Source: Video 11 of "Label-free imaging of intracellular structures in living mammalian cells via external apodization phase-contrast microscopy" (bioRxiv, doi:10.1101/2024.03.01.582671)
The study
The authors use external apodization phase-contrast (ExAPC) microscopy, which turns phase shifts of light passing through a cell into image contrast while reducing halos, to follow structures inside living cultured cells, including condensates, lipid droplets and mitochondria.

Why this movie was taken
It belongs to a set following mitochondria in Hep3B cells (human hepatocellular carcinoma) without drug or genetic induction. It is a single greyscale panel showing a small region of a cell, taken with a 100x oil objective at 37°C. Nothing is stained: grey level reflects phase shift, not a specific marker, so mitochondria appear together with any other structure that shifts phase, and no label in the frames says which is which. Images were acquired every 1 s; the printed clock (h:mm:ss.ms) runs from 0 to 10 min. The file may contain repeated frames. Scale bar 1 µm.

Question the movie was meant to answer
How do individual mitochondria behave over time in an untreated cell, in shape, position and relation to neighbouring mitochondria, and where along their length does any change occur?

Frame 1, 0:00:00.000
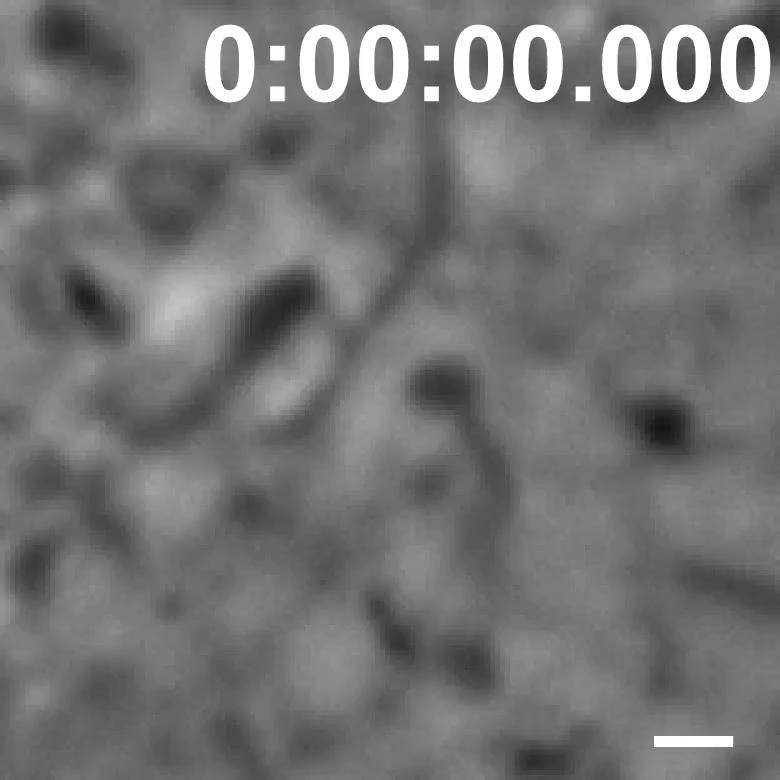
This is a patch of cytoplasm about 10 µm across in a living, untreated Hep3B liver cancer cell, where mitochondria share the space with other dense bodies such as lipid droplets, endosomes and lysosomes. Mitochondria are double-membraned compartments that make ATP. In mammalian cells generally, motors carry them along microtubules, Drp1 with ER and actin constricts and divides them, and mitofusins and OPA1 fuse them. The movie asks which of these remodelling events occur without a trigger, and where along an organelle they begin.

At the start, the population is mixed. One slender, probably mitochondrial tubule runs unbroken for roughly 5 µm, bending partway, which suggests a flexible organelle held along the cytoskeleton. Beside it, a thick, dense rod about 1.5 µm long tapers into a thinner, curved tail. That could be one mitochondrion of uneven calibre or two lying end to end; a static image cannot separate continuity from contact. Nearer the centre, a rounded body sits on a thin tail, either a swollen mitochondrial end or a droplet or vesicle touching a tubule. The compact, very dense isolated spot may be a lipid droplet or lysosome, though a short or end-on mitochondrion is possible. The thick-to-thin junctions are the places to watch; no division or fusion can be inferred yet.

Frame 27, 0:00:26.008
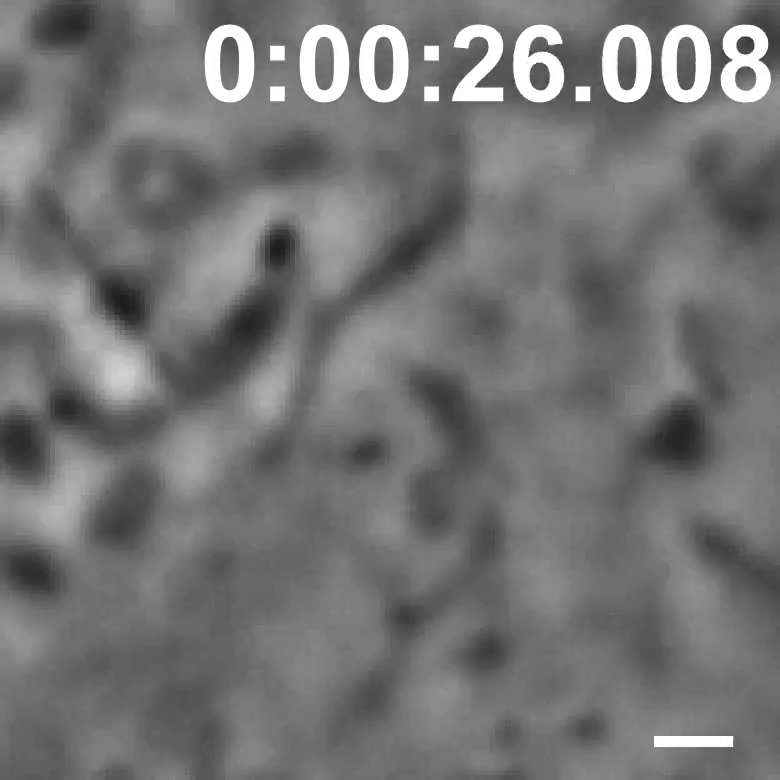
The thick rod and its curved tail behave as one organelle: they shift and bend together over 26 s without separating, which favours a single mitochondrion of uneven calibre over two touching end to end. Its thickness is being redistributed. The tail's far end gathers into a dense knob by about 16–22 s, while the thick part grades more gradually into the tail. Matrix and membrane are probably shifting along the tube, though tilt through focus could contribute.

The small dense body now at the rod's thick end is not a fission fragment: it was already separate nearby and only then came up against the tip, so this is contact, with no sign of fusion.

The neighbouring slender tubule stays continuous but acquires a kink, its upper half now thicker than its lower, probably from local pulling by motors or cytoskeletal attachments. Near the centre, the rounded head stretches into a short curved rod, making a deformable mitochondrial end likelier than a droplet. The compact dense spot barely moves, perhaps tethered.

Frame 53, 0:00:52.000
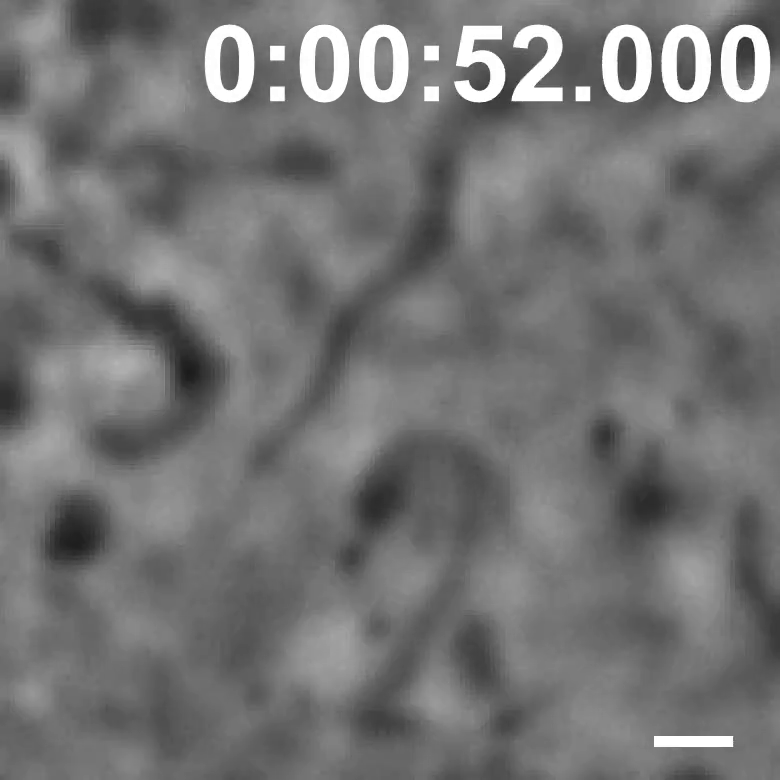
Two mitochondria appear to join end to end, the first candidate fusion in this movie. The thick rod with its curved tail first shortens and bends into a U of more even calibre by about 36–40 s. A separate dense body above it then lengthens into a rod, and its tip closes the gap, touching the U near its upper end at about 48 s. By 52 s the two form one unbroken hook, densest near the presumed junction. Mitofusins and then OPA1 would merge the outer and inner membranes, but tight contact or overlap would look similar; lasting joint movement would favour fusion.

The small dense body leaves the rod's tip and by 30 s lies against the slender tubule, so its contact was transient. That tubule straightens without breaking. Near the centre, the curved rod and the tubule below now look like one arch, though fading midway leaves their continuity uncertain. The compact dense spot shifts about 1 µm by 30 s, so my suggestion that it was tethered was wrong.

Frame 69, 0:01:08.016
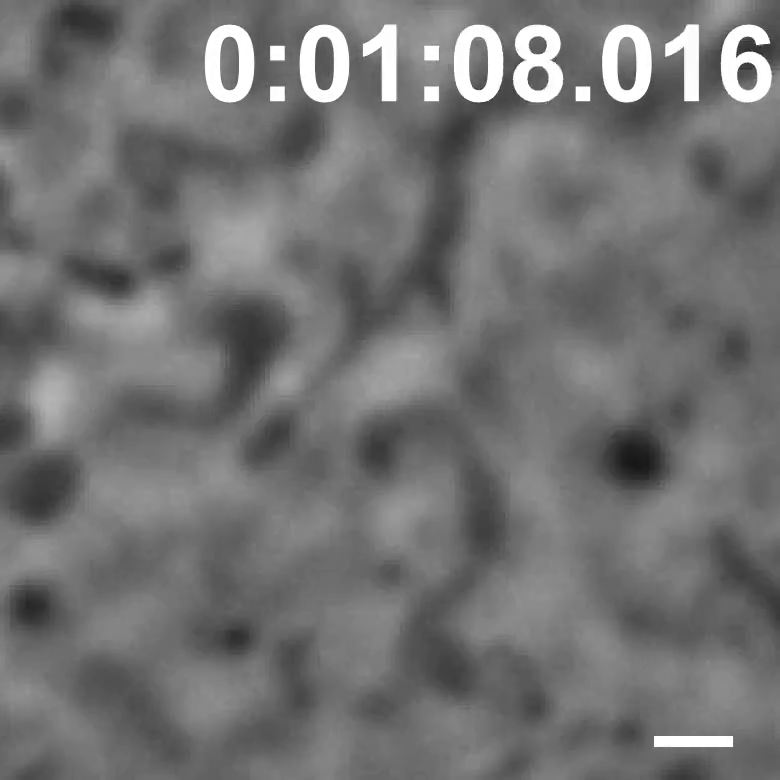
The apparent end-to-end fusion did not last. By 56 s the upper dense rod and the U-shaped mitochondrion are separate again, and the gap persists through 68 s. My earlier reading of a joined hook is therefore better explained by brief contact or overlap; a transient "kiss-and-run" fusion, described in other cells, is possible but untestable without a matrix marker. Once free, the U concentrates mass at its upper, formerly touching end, which becomes a thick head on a thinner, bent tail by 68 s, so uneven calibre is reversible within this organelle.

The central arch now holds together from its dense head down its right limb while changing shape, supporting one continuous mitochondrion. By 68 s its lower end swings against a neighbouring body, a contact only.

A dense body runs up the slender tubule, covering about 1.4 µm between 58 and 62 s, and halts at the kink. At roughly 0.35 µm/s it is probably a small organelle carried along the same track, so the thickening at the kink at 64 s is unlikely to be the tubule's own swelling. Short side projections appear there by 66-68 s, perhaps crossing structures or pulled-out branches. The tubule's lower end carries a small knob from 54 s; by 68 s a paler stretch separates it from an oval body, probably the same swollen end, though severing is possible.

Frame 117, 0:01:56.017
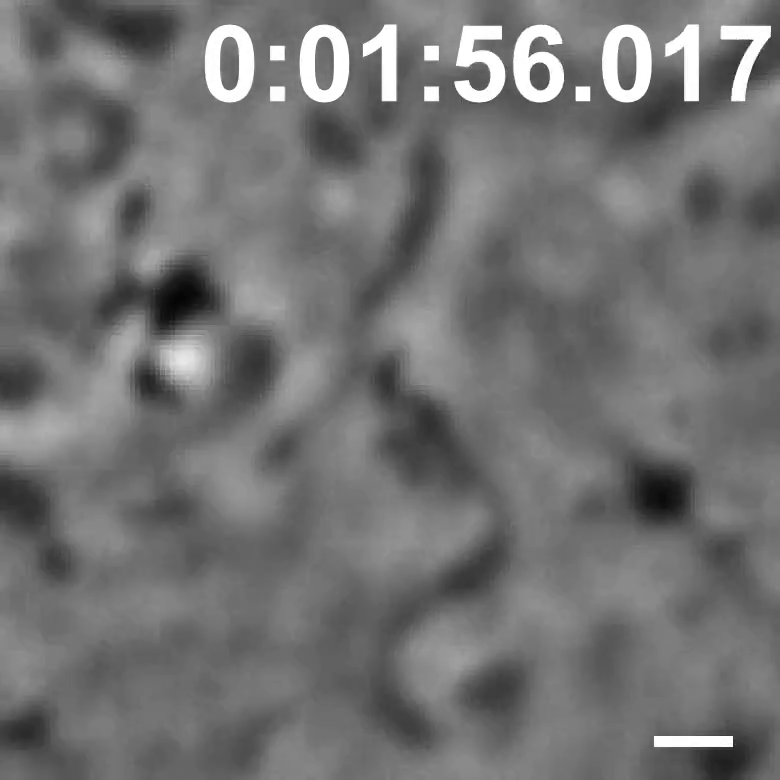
The central mitochondrion's free upper tip finds the side of the slender tubule, which could be the first step toward end-to-side fusion. As its hooked end opens out, the tip meets the tubule's flank at about 92-94 s, well above the tubule's knobbed lower end, then lets go: a pale gap separates them at 98-106 s. It touches again at 108-112 s and still lies at or very near that place at 116 s. Repeated touching would fit membranes being tethered before they merge, but brief contact or overlap looks alike, and the link still varies, so fusion is not shown.

Behind the tip, the arch becomes a zigzag by 100-108 s that stays continuous through its midpoint bend. A fine strand runs from that bend toward the compact dense body, so a sideways pull may sharpen the kink; an unrelated filament crossing there is possible. By 116 s the upper limb looks thick and lumpy, through folding, local swelling or overlying organelles.

The slender tubule loses its side projections within 8 s, favouring crossing structures over branches, and its thin lower end runs into the oval body, which favours a swollen end over a severed tip.

The U-shaped mitochondrion opens into a wide cup by 92 s, keeping its thick head. Very dense mobile bodies, probably lysosomes or droplets, then crowd into it without visible fusion.

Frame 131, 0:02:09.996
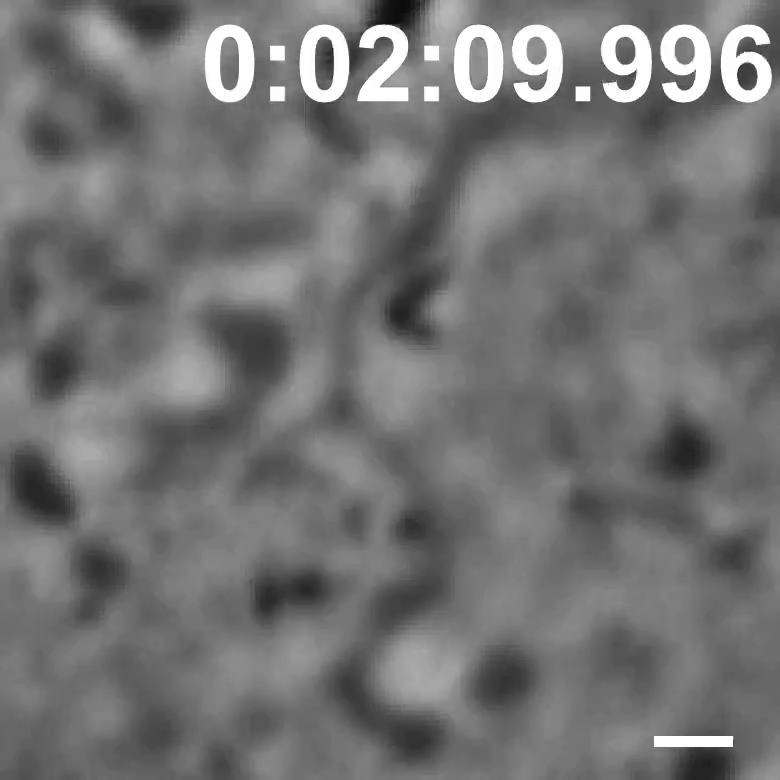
The central mitochondrion's upper tip and the side of the slender tubule now form a three-armed junction, a probable end-to-side fusion. By 118 s the thinned upper limb runs into the tubule's flank where the tip had touched it, and at 128-130 s three arms meet there: the tubule above, the central mitochondrion on one side, and the tubule's own lower end, which carries on past the joint as a faint third arm beside the cup. In mammalian cells mitofusins merge outer membranes and OPA1 inner ones, and a tip meeting a side makes a branch. Tight contact or overlap remains possible until the arms move together over a longer time.

Much of the other change is traffic. The very dense body leaves the cup-shaped mitochondrion as an elongated rod, covering about 2.3 µm in 4 s; at nearly 0.6 µm/s, that fits transport along microtubules, probably of a lysosome, endosome or droplet. The cup keeps its thick head and, by 128 s, a clear curved tail, so the crowding caused no lasting fusion. Another dense body passes from beside the cup onto the slender tubule at 122-124 s, turns across it, and lies beside it as a hook by 130 s. The central mitochondrion's lumpy upper limb thins as small dense bodies separate from it, favouring overlying organelles over swelling; its lower bends persist without a break.

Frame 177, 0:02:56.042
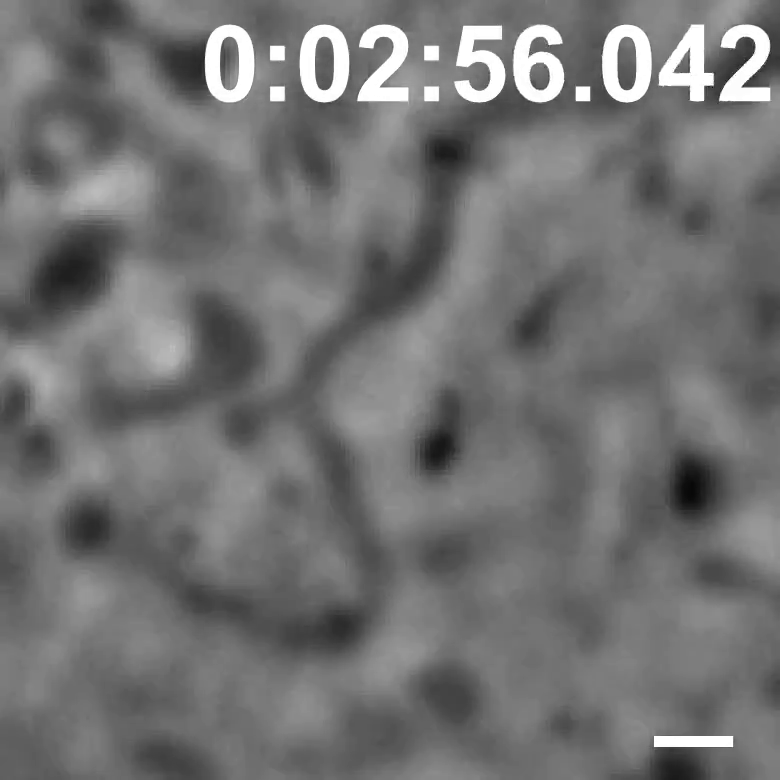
The end-to-side junction survives large movements, so the slender tubule and the central mitochondrion now look like one Y-shaped network rather than crossing neighbours. At 142-150 s three clear arms meet: the upper tubule, the central limb, and the tubule's original lower end, about 1.5 µm long. The upper connection pales at 152-168 s, while the lower end and the central limb still form one arch; from about 170 s a continuous path from upper tubule to central limb returns as the limb swings and bows. Such lasting joint movement favours fusion over contact, though only a matrix marker could show shared contents. A dense body rides on the central limb at 160-166 s and is then gone, with the limb intact. The third arm shortens to a stub ending in a small knob by 168-176 s, by retracting or tilting out of focus.

The central mitochondrion's lower zigzag becomes a single sharp bend, with a long arm reaching away toward a dense round body. Cytoskeletal pulling probably reshaped it, but that region is too faint at 160 s to exclude its tail folding back and contacting another segment.

The cup-shaped mitochondrion evens out by 152 s, then regains its thick head, so calibre again changes reversibly. Its lower arm meets the Y-junction's stub around 168 s, without evidence of lasting fusion.

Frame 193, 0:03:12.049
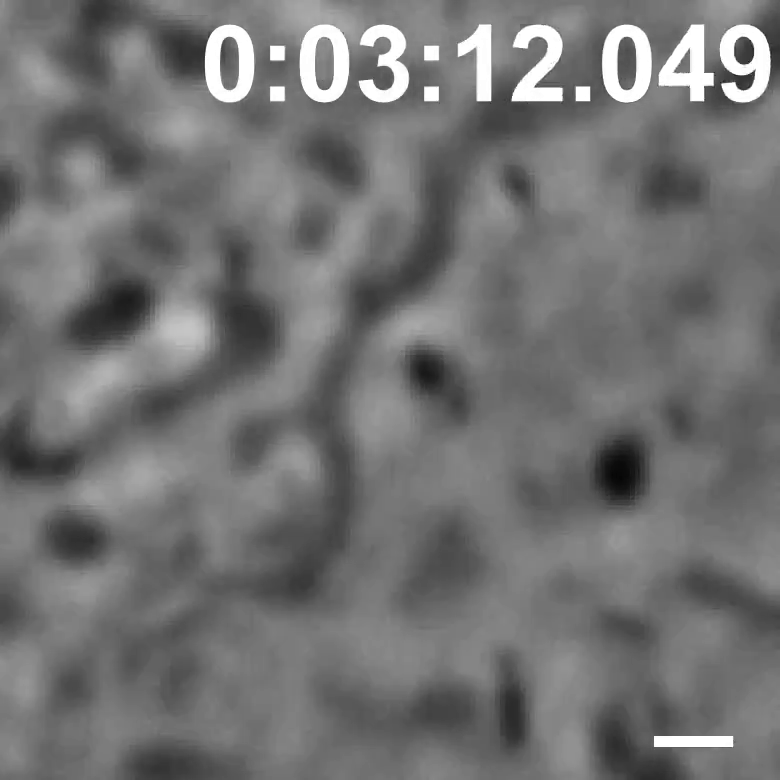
The Y-shaped mitochondrial network holds together under movement. Its junction shifts with both main arms, and the short stub stays attached, curling into a hook by 192 s. The knob I placed beside the stub therefore looks like its end, which favours a true branch over a crossing. Higher up, the dense knob on the slender tubule moves off as a separate small organelle.

The sharp lower bend rounds out by 180 s and draws upward, perhaps as tension on it changes. Its long arm fades from about 184 s; at 192 s only a faint strand remains, no longer leading to the dense round body. Tilt out of focus, thinning or retraction could explain this, so fission is not established.

A small dense body appears to slide along the cup-shaped mitochondrion's lower arm toward its head. By 192 s that arm forms a nearly straight path of about 3 µm, ending at a dense curved body. Pulling could have stretched it, but end-to-end contact with another mitochondrion fits equally well.

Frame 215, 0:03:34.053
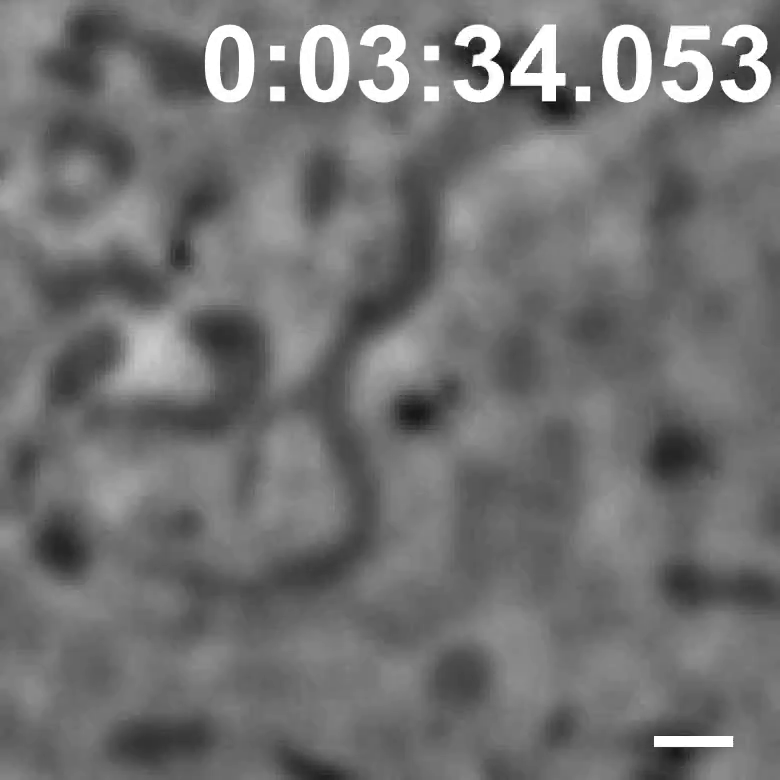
The Y-shaped mitochondrial network reorganises around its side branch while its main path stays unbroken. The hooked stub straightens into a thick branch by 196 s, then swings downward and thins from about 208 s. Its base now forms a faint bridge to the bend of the cup-shaped mitochondrion by 214 s. This could be a new branch-to-side contact, the step before fusion, but close apposition looks the same and no shared movement is established.

The cup's long straight path has resolved: the dense curved body is gone from its end by 196 s and the arm is shorter, favouring end-to-end contact with another organelle over stretching. The cup keeps its thick head as its lower arm levels out.

The network's lower tail reappears at 196 s as a thin continuous strand, then fades again, so its earlier loss was probably defocus or thinning rather than fission. The bend then relaxes into a smooth curve, probably as cytoskeletal tension eases. The two-lobed dense body beside the junction pivots in place, perhaps tethered.

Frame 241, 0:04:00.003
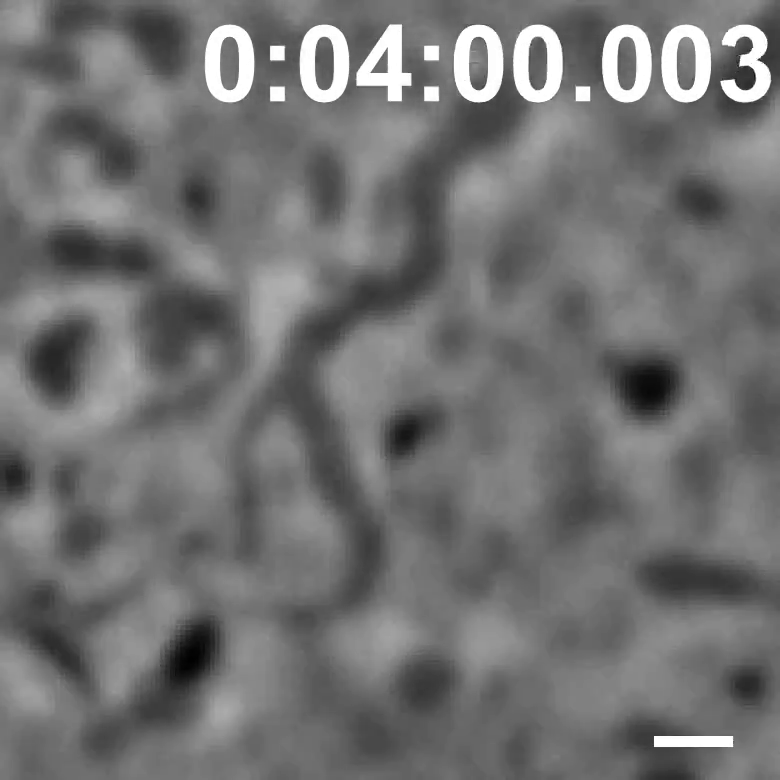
The Y-shaped mitochondrial network draws out a thin tubule from its side branch. The branch lengthens from about 1.3 to 2.5 µm between 214 and 232 s, at under 0.1 µm/s, and carries a small knob at its tip at 224 s. In other cells, kinesin pulls similar thin tubules from mitochondria along microtubules; that fits here, though tilting into focus could add to the apparent growth.

By 228-236 s the branch tip meets the network's own lower tail, outlining a closed loop. By 240 s both ends fade near that meeting point, so self-contact is supported but lasting self-fusion is not. The main path stays unbroken.

A clear gap opens between the branch and the cup-shaped mitochondrion by 228 s, so the earlier bridge was transient apposition, not a step toward fusion. The cup's head enlarges as its lower arm thins, consistent with mass shifting toward the head or with folding. A dense body touches the arm's end at 232 s, then separates.

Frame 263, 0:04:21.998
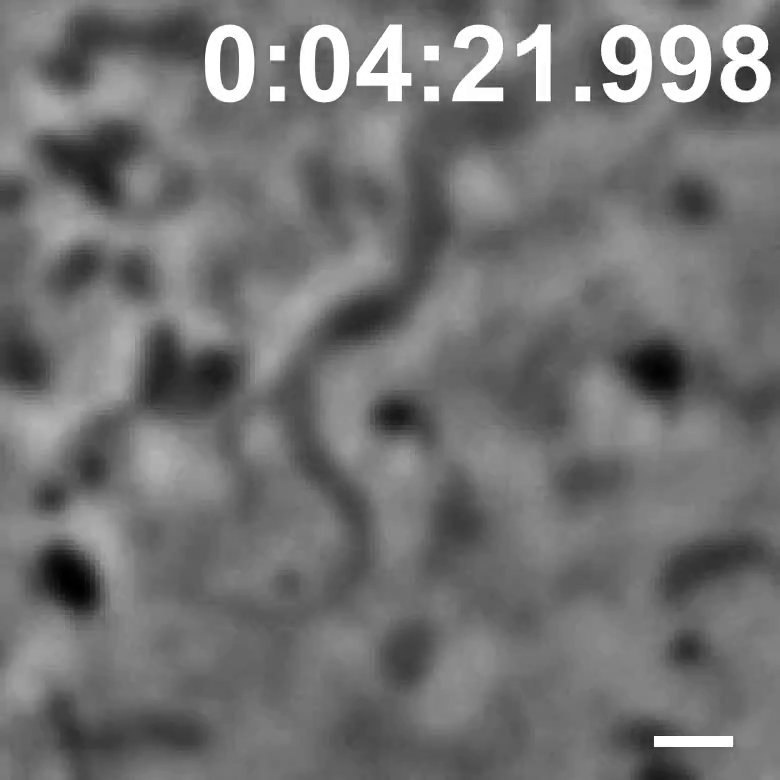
The Y-shaped mitochondrial network stays intact while its side branch gathers material at the tip and then fades. By 248-252 s the branch ends in a distinct knob, clear of the lower tail, so the earlier self-contact did not become lasting fusion. In other cells, such bulbs are seen at the tips of motor-pulled tubules or where matrix and membrane collect. From 258 s the knob is no longer distinct and the branch pales, through thinning, retraction or defocus. A small body inside the loop appears while the knob is still attached, so it is not the knob pinched off.

A short stretch just above the junction becomes denser from about 252 s, probably by mass shifting along the tube or an overlying organelle; no constriction-driven division follows.

The cup-shaped mitochondrion compacts its ring-like head, then draws out a tail toward small dense bodies by 256 s. By 262 s the head is two-lobed beside the branch base, which could be folding or two overlapping organelles.

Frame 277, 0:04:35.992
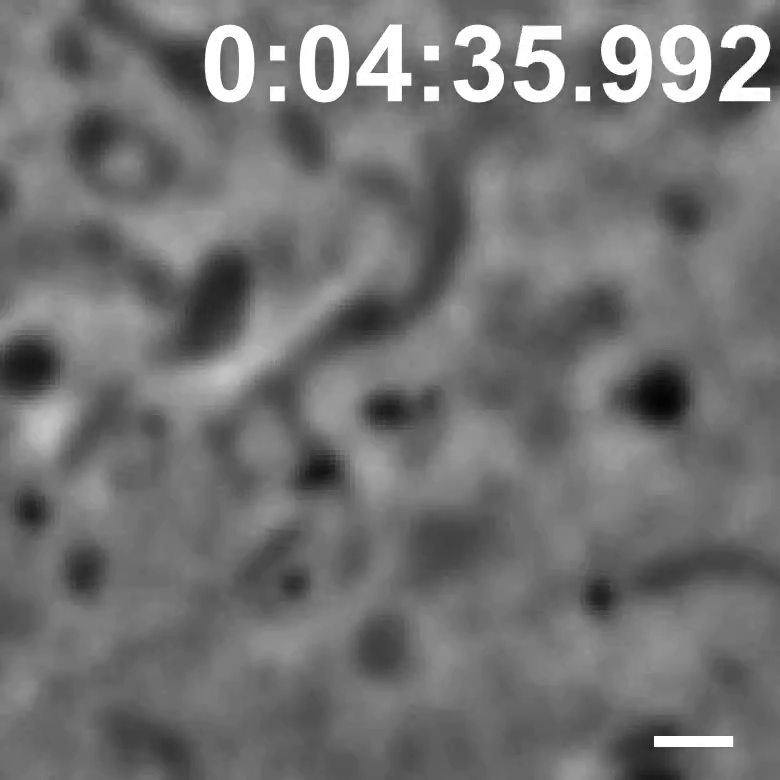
The cup-shaped mitochondrion resolves into separate pieces, making this a candidate division. Its two-lobed head begins to part at 264 s, and by 268 s one lobe is a distinct rod about 1.3 µm long, no longer joined to a thin curved strand. A faint extension from the rod points toward a strand in the old tail's position at 272 s, but the gap is clear by 276 s. Drp1-driven fission at the thick-to-thin junction would fit; two overlapping organelles sliding apart would too.

The Y-shaped network keeps its upper path and a short branch base, while its lower arm thins and pales. A small dense body holds position for several seconds, then travels about 1.2 µm between 274 and 276 s, a speed fitting motor transport, and reaches that arm. Beyond the contact, the arm is barely traceable. Lysosomes mark some fission sites in other cells, but the arm was already fading, so defocus or thinning remains likely.

